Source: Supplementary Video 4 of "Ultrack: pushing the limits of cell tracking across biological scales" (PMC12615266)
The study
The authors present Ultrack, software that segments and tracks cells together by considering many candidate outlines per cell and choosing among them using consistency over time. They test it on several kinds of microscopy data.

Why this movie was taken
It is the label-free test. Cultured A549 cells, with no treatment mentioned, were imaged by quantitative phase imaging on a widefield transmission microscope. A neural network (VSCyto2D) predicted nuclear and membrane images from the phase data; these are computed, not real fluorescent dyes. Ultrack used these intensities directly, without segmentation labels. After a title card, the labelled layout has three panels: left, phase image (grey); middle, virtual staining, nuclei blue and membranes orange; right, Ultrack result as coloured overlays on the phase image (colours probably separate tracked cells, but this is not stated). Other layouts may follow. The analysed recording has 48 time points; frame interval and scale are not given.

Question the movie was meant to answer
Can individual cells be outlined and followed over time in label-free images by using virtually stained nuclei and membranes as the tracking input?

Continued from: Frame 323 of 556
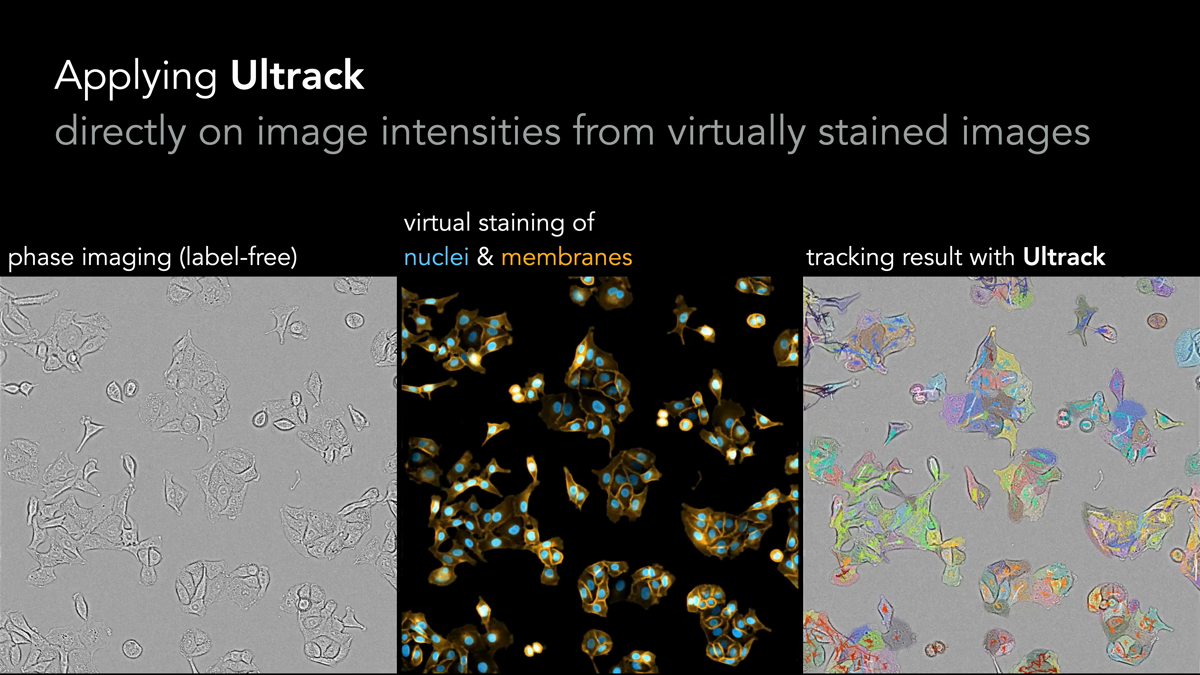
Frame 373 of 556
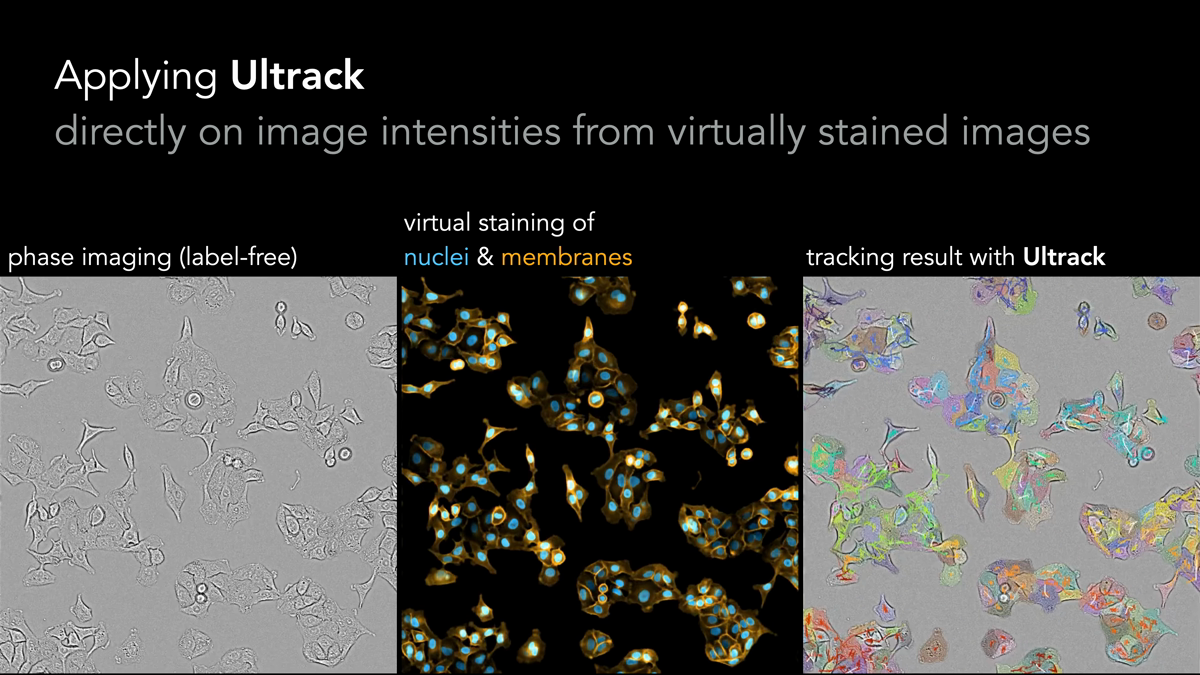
The A549 cells keep proliferating, with predicted nuclei rising from about 150 to 180. Two neighbours at upper right divide in step: a stellate cell and its compact neighbour retract into isolated spheres at the same time point, and each is then replaced by a close pair that begins to draw out. Such timing would suit sisters that shared a cell-cycle clock, though chance is possible. The spindle cell at the large left island's upper right side also rounds into a sphere, becomes two bodies with a nucleus each, and draws out into two joined spindles, so this is a division. One cell of the doublet left of the central island divides too, while its partner stays flat.

In the top-centre island, two broad, large-nucleus cells reach mitosis: one gives way to smaller cells, while the other is still a sphere. Their flattened neighbours stay joined around them, so the island tolerates rounding. Two cells at the upper-left island's right side also divide, and the lower islands become linked through thin cells.

The upper-left island's persistently bright cell finally flattens into one broad cell with one predicted nucleus and no visible cleavage. Its rounding was therefore probably weak attachment that reversed, not mitosis or death. The round body at upper right still does not spread; predicted membrane divides its two nuclei, so it is a doublet.

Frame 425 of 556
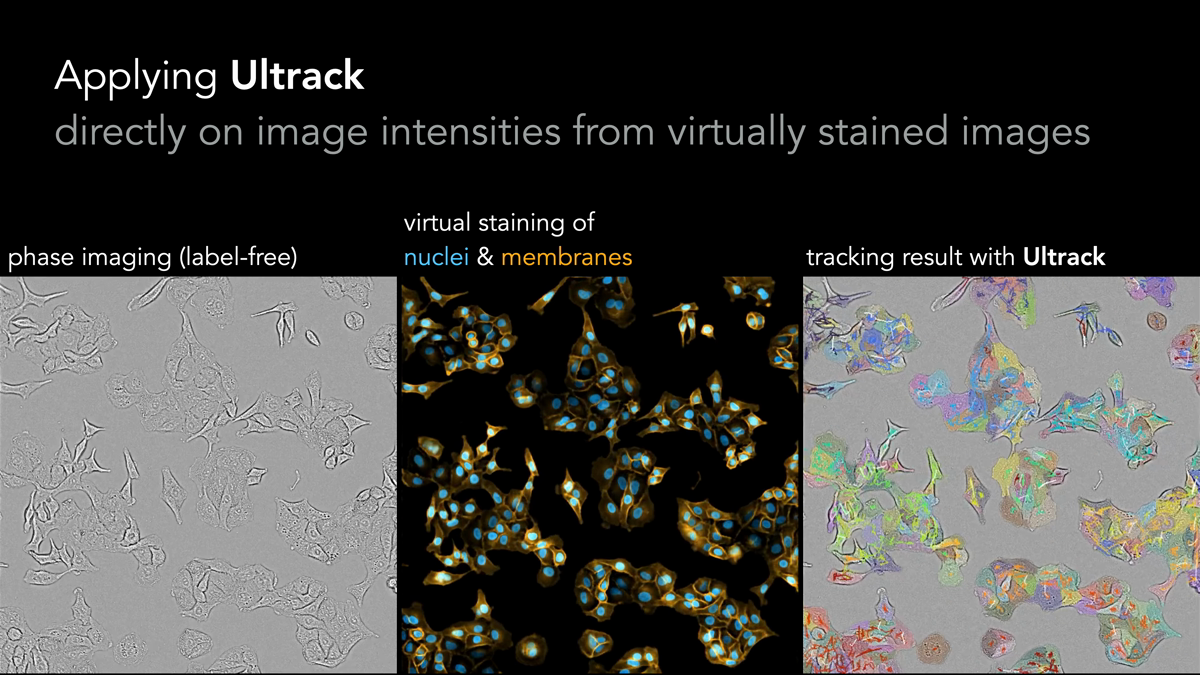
The A549 cells now complete several divisions whose outcomes were open, and predicted nuclei approach 200. The sphere within the top-centre island becomes a stacked pair, then smaller cells that take up membrane borders with their neighbours, and a second cell above it follows the same course. A cell at the right side of the island below rounds, splits into a close pair and starts to flatten, as does another bright pair where the top-centre and right-hand islands nearly meet. The upper-left island is busiest: cells along its lower left and right sides divide, then two at its upper left round and split at the same time points, and a new tight pair inside it is just dividing at the end. Rounding and splitting last only a time point or two, while regaining a flat, adherent shape takes longer.

The paired bodies at upper right draw out into four spindle-like cells, strengthening the case for two divisions. Few neighbours confine them, so they probably polarize instead of packing together. One shortens and rounds again by the end, more likely from contraction or weak attachment than another mitosis so soon.

The top-centre island's leading point, now a single-nucleus cell, reaches the island above and forms a bridge, while an elongated cell crawls into view beside that island's left edge. New contacts and single-cell migration therefore proceed at once.

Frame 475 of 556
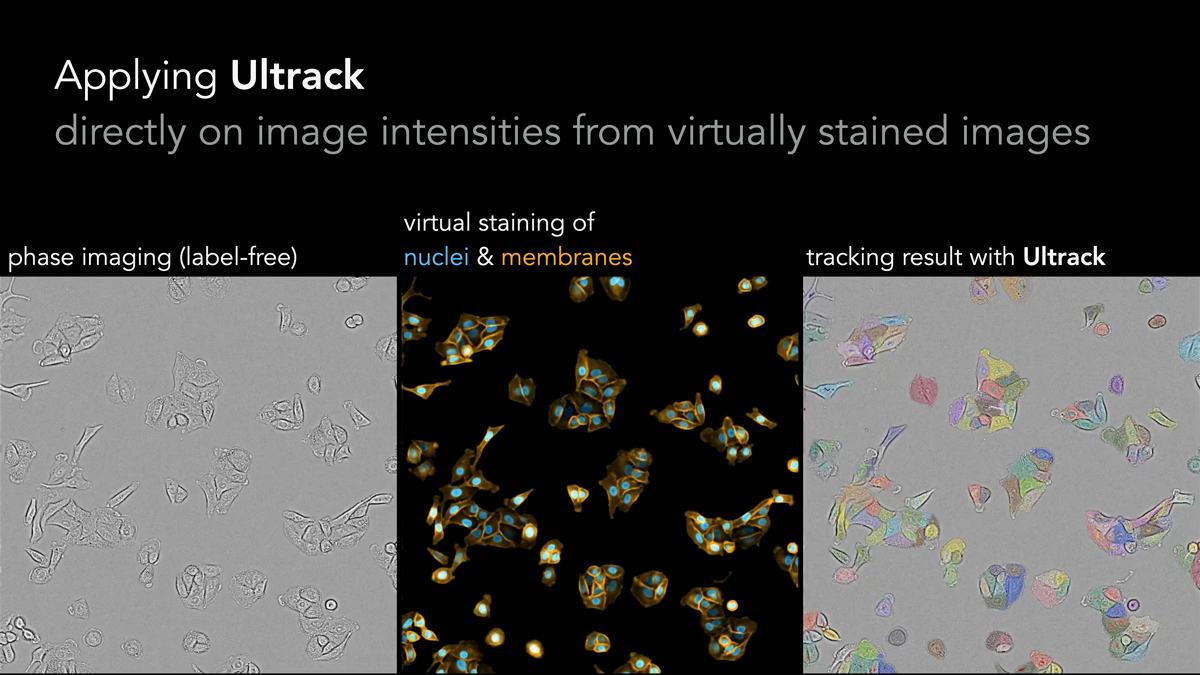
The A549 culture reaches the end of the recording still proliferating, at about 200 predicted nuclei; the sparse culture that follows, from about frame 466, is the movie restarting at its first time point, not mass death or detachment. The bright pair in the upper-left island separates and flattens into it, supporting the division suggested earlier. A cell at the top-right edge rounds, becomes a close pair and begins to spread, and two cells inside the large left island divide in turn. A sphere beside that island's lower tip becomes a pair that is already starting to flatten when the recording ends.

The elongated cell beside the upper island first trails a long, thin tail, then retracts into a compact, bright body and at the last time points lengthens again around one predicted nucleus. Its rear adhesions probably gave way under contractile tension; the re-extension without division argues against mitotic rounding. The small cell among the upper-right spindles lengthens, rounds and lengthens again without dividing, which also favours reversible contraction.

The narrow bridge above the top-centre island persists until the restart, so that contact withstands pulling, while the islands on its right and below stay linked through thin cells.

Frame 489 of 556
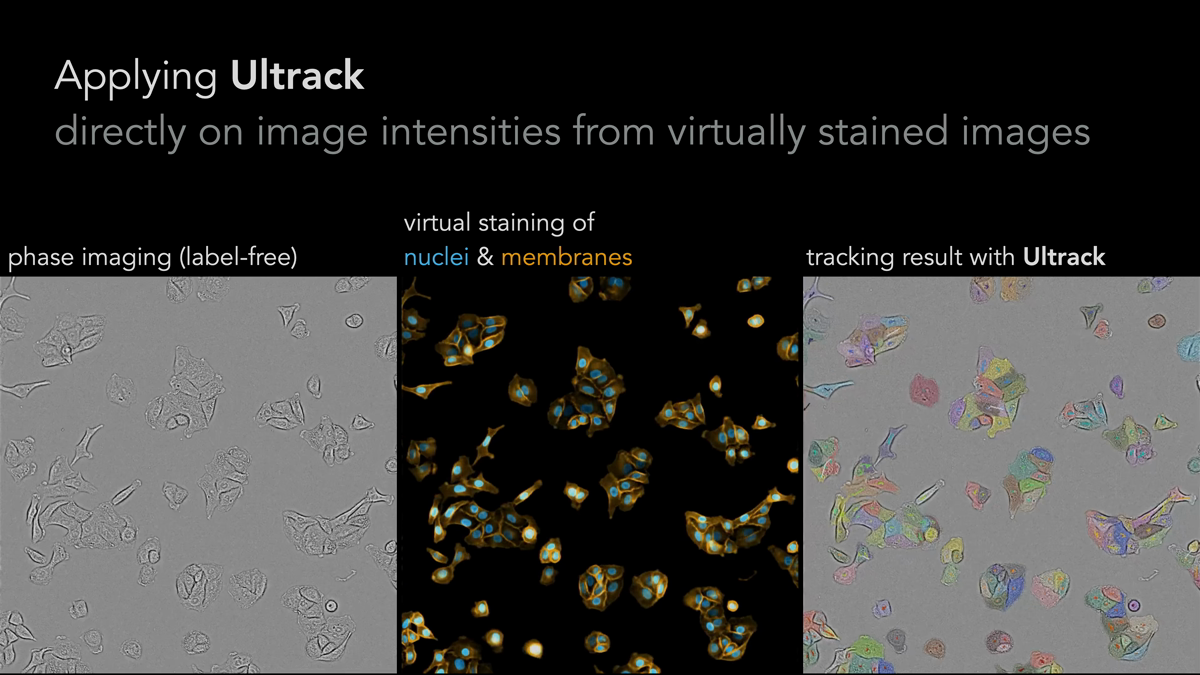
The A549 cells are mostly remodelling their edges, as crawling cells do between divisions; because this is the replayed early part of the recording, it adds detail but no independent evidence. The slender cell above the large left island shortens, and its lower end draws clear of the island while both ends stay splayed around one predicted nucleus. Its adhesions probably hold at each end while actomyosin tension shortens the body between them. The elongated cell on that island's upper right side broadens into a wedge, then slims into a narrow spindle, so cell shape here is readily reversible.

The small doublet left of the central island briefly puts out a rounded nub from one of its two cells and takes it back, perhaps a bleb or an unstable protrusion. At upper right, the stellate cell's compact neighbour becomes more angular, suggesting new anchorage. The larger islands keep their contacts, and no division is resolved. The slight overall dimming is a video fade, not loss of nuclear or membrane content.

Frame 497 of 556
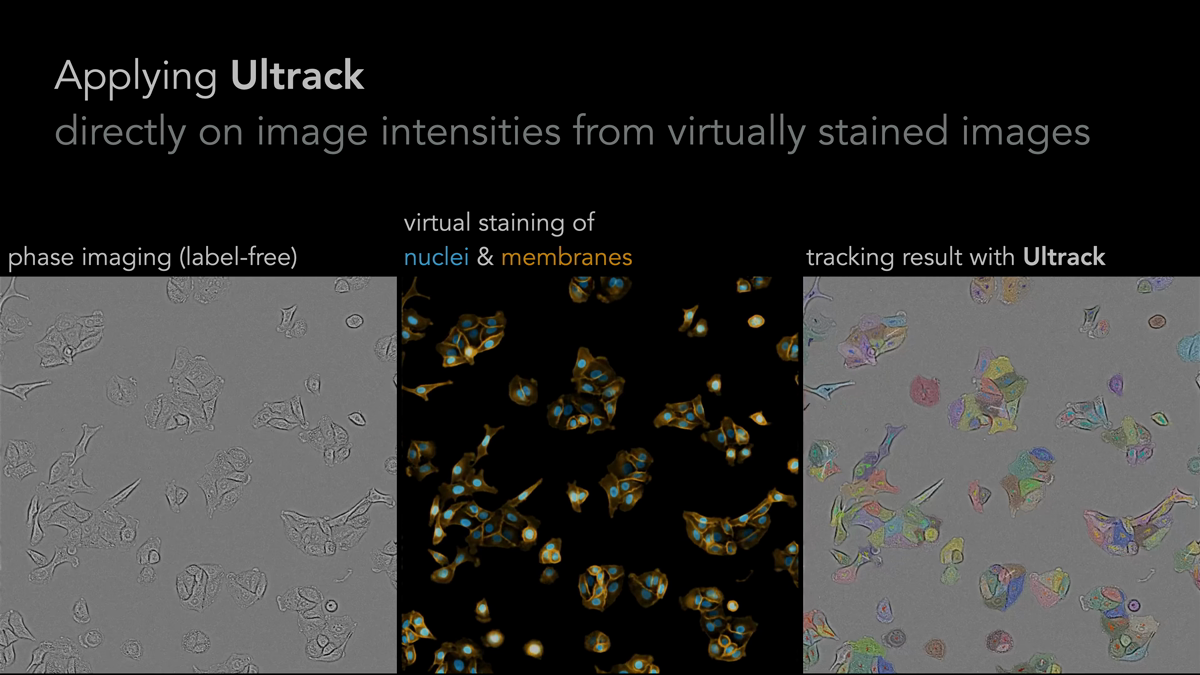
The A549 cells extend and reshape protrusions, and islands approach one another by spreading across open dish. The right one of the two compact lower islands pushes a lobe toward its partner and roughly halves the gap between them, and the right-hand island and its left neighbour also close most of their gap. Actin-driven edge advance probably does this, since both pairs stay spread rather than rounding up, and cadherin contacts could form next.

The spindle on the large left island's upper right side lengthens and sharpens, while the small lone cell below that island lengthens and puts out rounded lobes at its ends. The slender cell above the island now sends a thin lower process back toward it, so its clearance was brief. At upper right, the stellate cell narrows as its neighbour flattens and loses phase contrast, as expected if it spreads thinner.

Most of this falls in one jump between recorded time points, so its speed is unresolved. The round cells in the upper-left island and at the left island's tip stay round, and no division is seen. This is still the replay, and the dimming is the video fading.

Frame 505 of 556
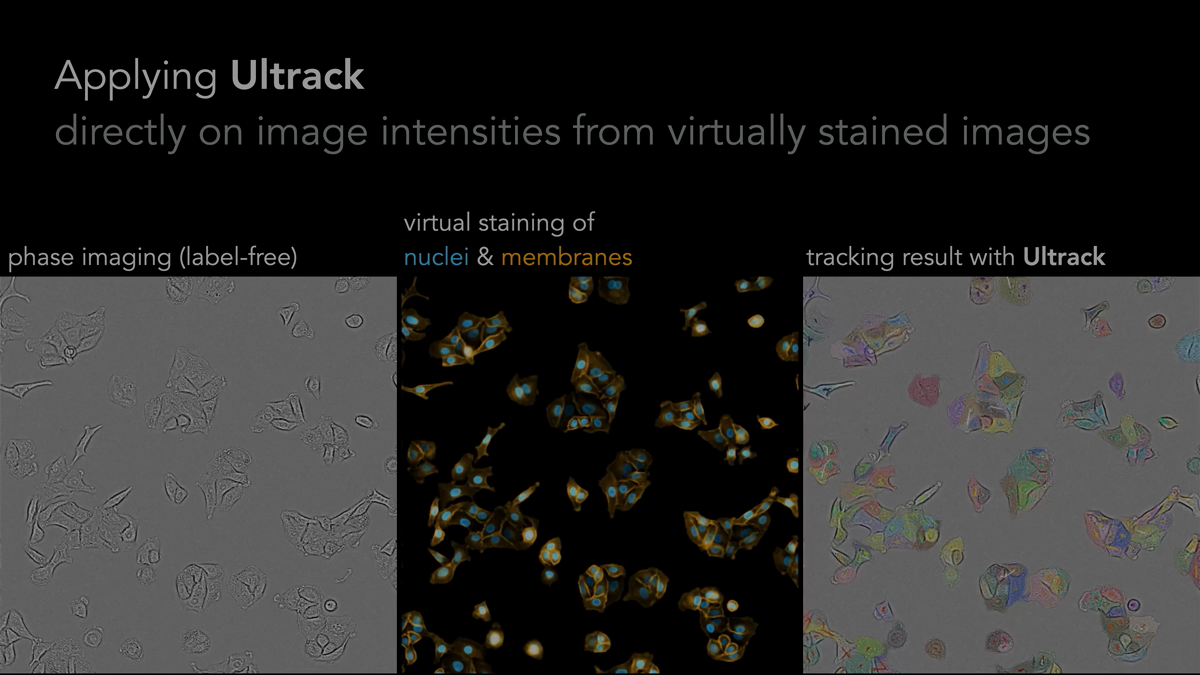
The A549 islands keep reaching toward each other, while single cells reverse their protrusions. The two compact lower islands first draw slightly apart, then the right one extends a pointed corner that comes close to, or just touches, its partner; most of their facing edges stay apart. This is probing rather than a settled contact, and cadherin junctions would have to form along a wider edge for it to last. The top-centre island's leading cell also draws its free edge into a narrower point without leaving its neighbours.

The spindle at the large left island's upper right side shortens and thickens, and the lone cell below that island takes back its lobes, so both extensions were brief, probably because adhesions at their tips failed to mature. At upper right, the stellate cell contracts into a triangle, then regains several points, consistent with repeated probing for anchorage.

These changes fall in two jumps between recorded time points, with a hold between them. The persistently round cells stay round, and no division is resolved in this replay.

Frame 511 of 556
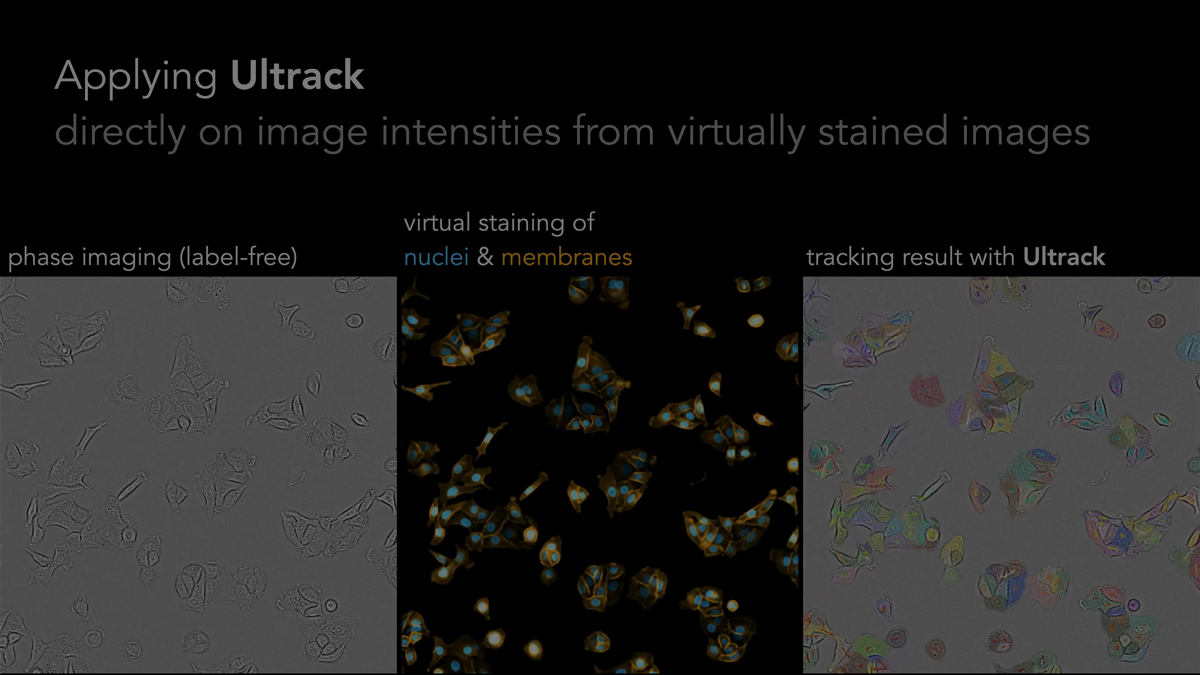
The A549 cells reverse contacts and protrusions made moments earlier, which suggests that many early adhesions are provisional. The right one of the two compact lower islands withdraws the corner it had sent toward its partner, so the gap between them opens again. Cortical tension probably won before any contact could strengthen; the same time points, undimmed in the first pass, show the same reopening.

The spindle at the large left island's upper right side lengthens again into a straight, blunt-ended rod whose narrow base still reaches the island. Its free end probably advances and grips while a trailing attachment tethers it. The top-centre island's leading cell also pushes its narrow tip outward, ending in a small rounded nub. At upper right, the stellate cell's neighbour changes from angular to a smoother, more elongated oval, probably as it pulls in its corners.

All this falls in one jump between recorded time points of the replay. The persistently round cells do not spread, and no division is resolved.

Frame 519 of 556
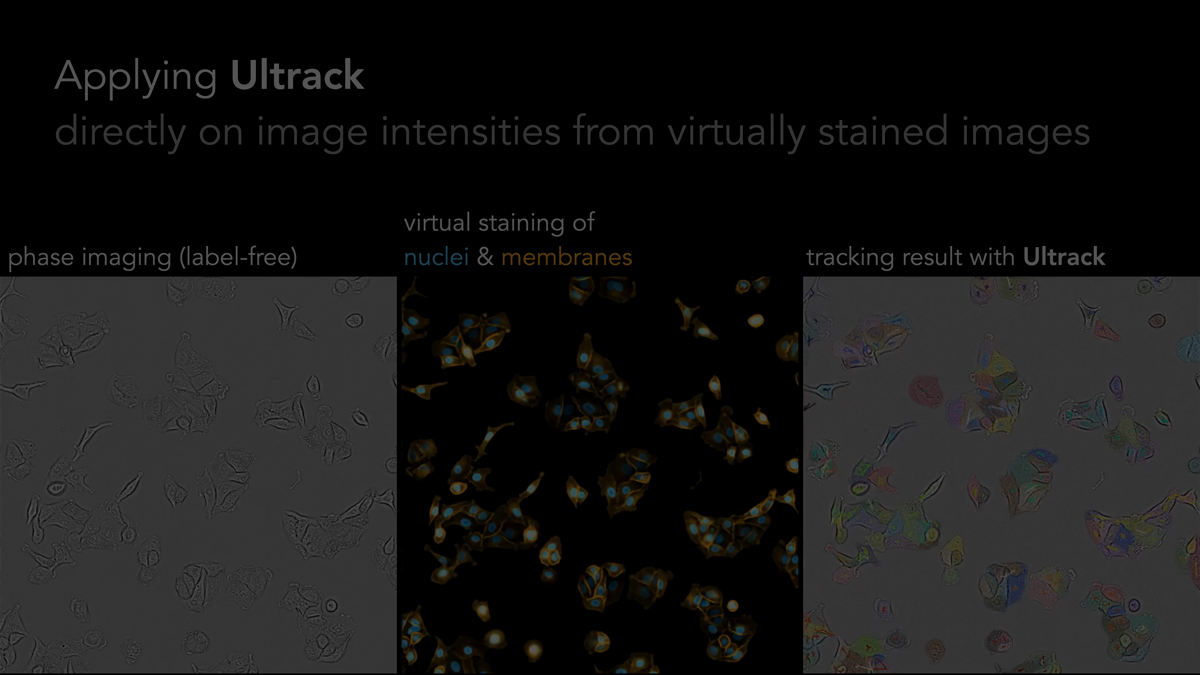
One cell in the upper left part of the large left island enters mitosis, while its neighbours stay spread. Where a broad, flattened cell lay, a compact oval body with a strong phase rim now sits with a bar across its middle, as expected if the cell has loosened its adhesions, thickened under cortical tension and probably aligned its chromosomes. This replays the division seen at the same place in the first pass.

The two compact lower islands stay close but apart, their facing edges shifting only slightly, so their brief approach has not become a contact. The slender cell above the left island lengthens, its lower process reaching toward the island. The blunt rod on the island's upper right side tapers to a spindle held by a thin, drawn-out base, probably a rear attachment under tension. At upper right, the stellate cell's neighbour changes from oval to an elongated wedge, so that rounding reversed.

These changes fall in one jump between replayed time points. The persistently round cells remain round.

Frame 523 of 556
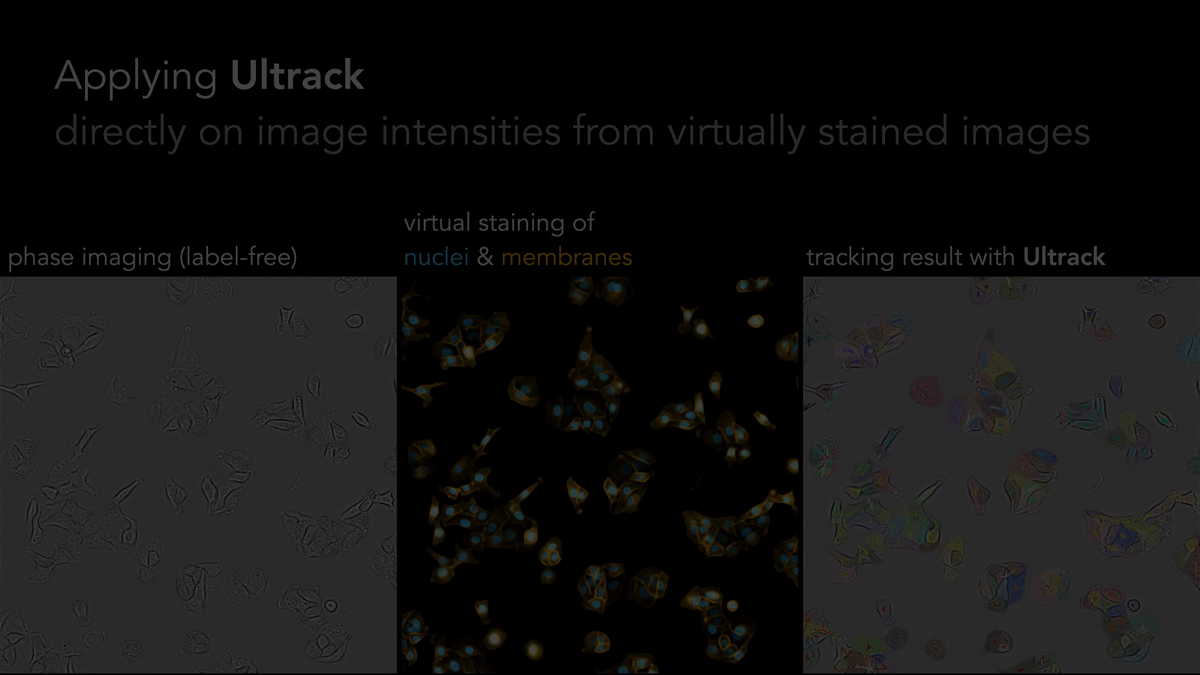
The rounded cell in the upper left part of the large left island completes its division within one recorded step: two angular bodies, joined at a narrow point and each with its own predicted nucleus and overlay, replace the barred oval and begin to flatten. Cleavage itself falls between time points, and both daughters start to respread at once beside their neighbours.

The top-centre island's leading cell pushes its tip farther into open dish on a longer, thinner stalk while staying attached to its neighbours, so that protrusion now persists across steps and probably has firmer anchorage than the brief ones elsewhere. In contrast, the slender cell above the left island shortens into a compact rod, and the stellate cell draws in its splayed arms, as expected if tip adhesions yield to actomyosin tension.

At the central island's left edge, one cell narrows and thickens above a thin, pointed tail while its predicted nucleus brightens; in the first pass this cell next rounded and divided. A large upper cell of that island takes new overlays although it still shows one undivided predicted nucleus, so this is reassigned tracking rather than division. The round doublet at upper right still does not spread.

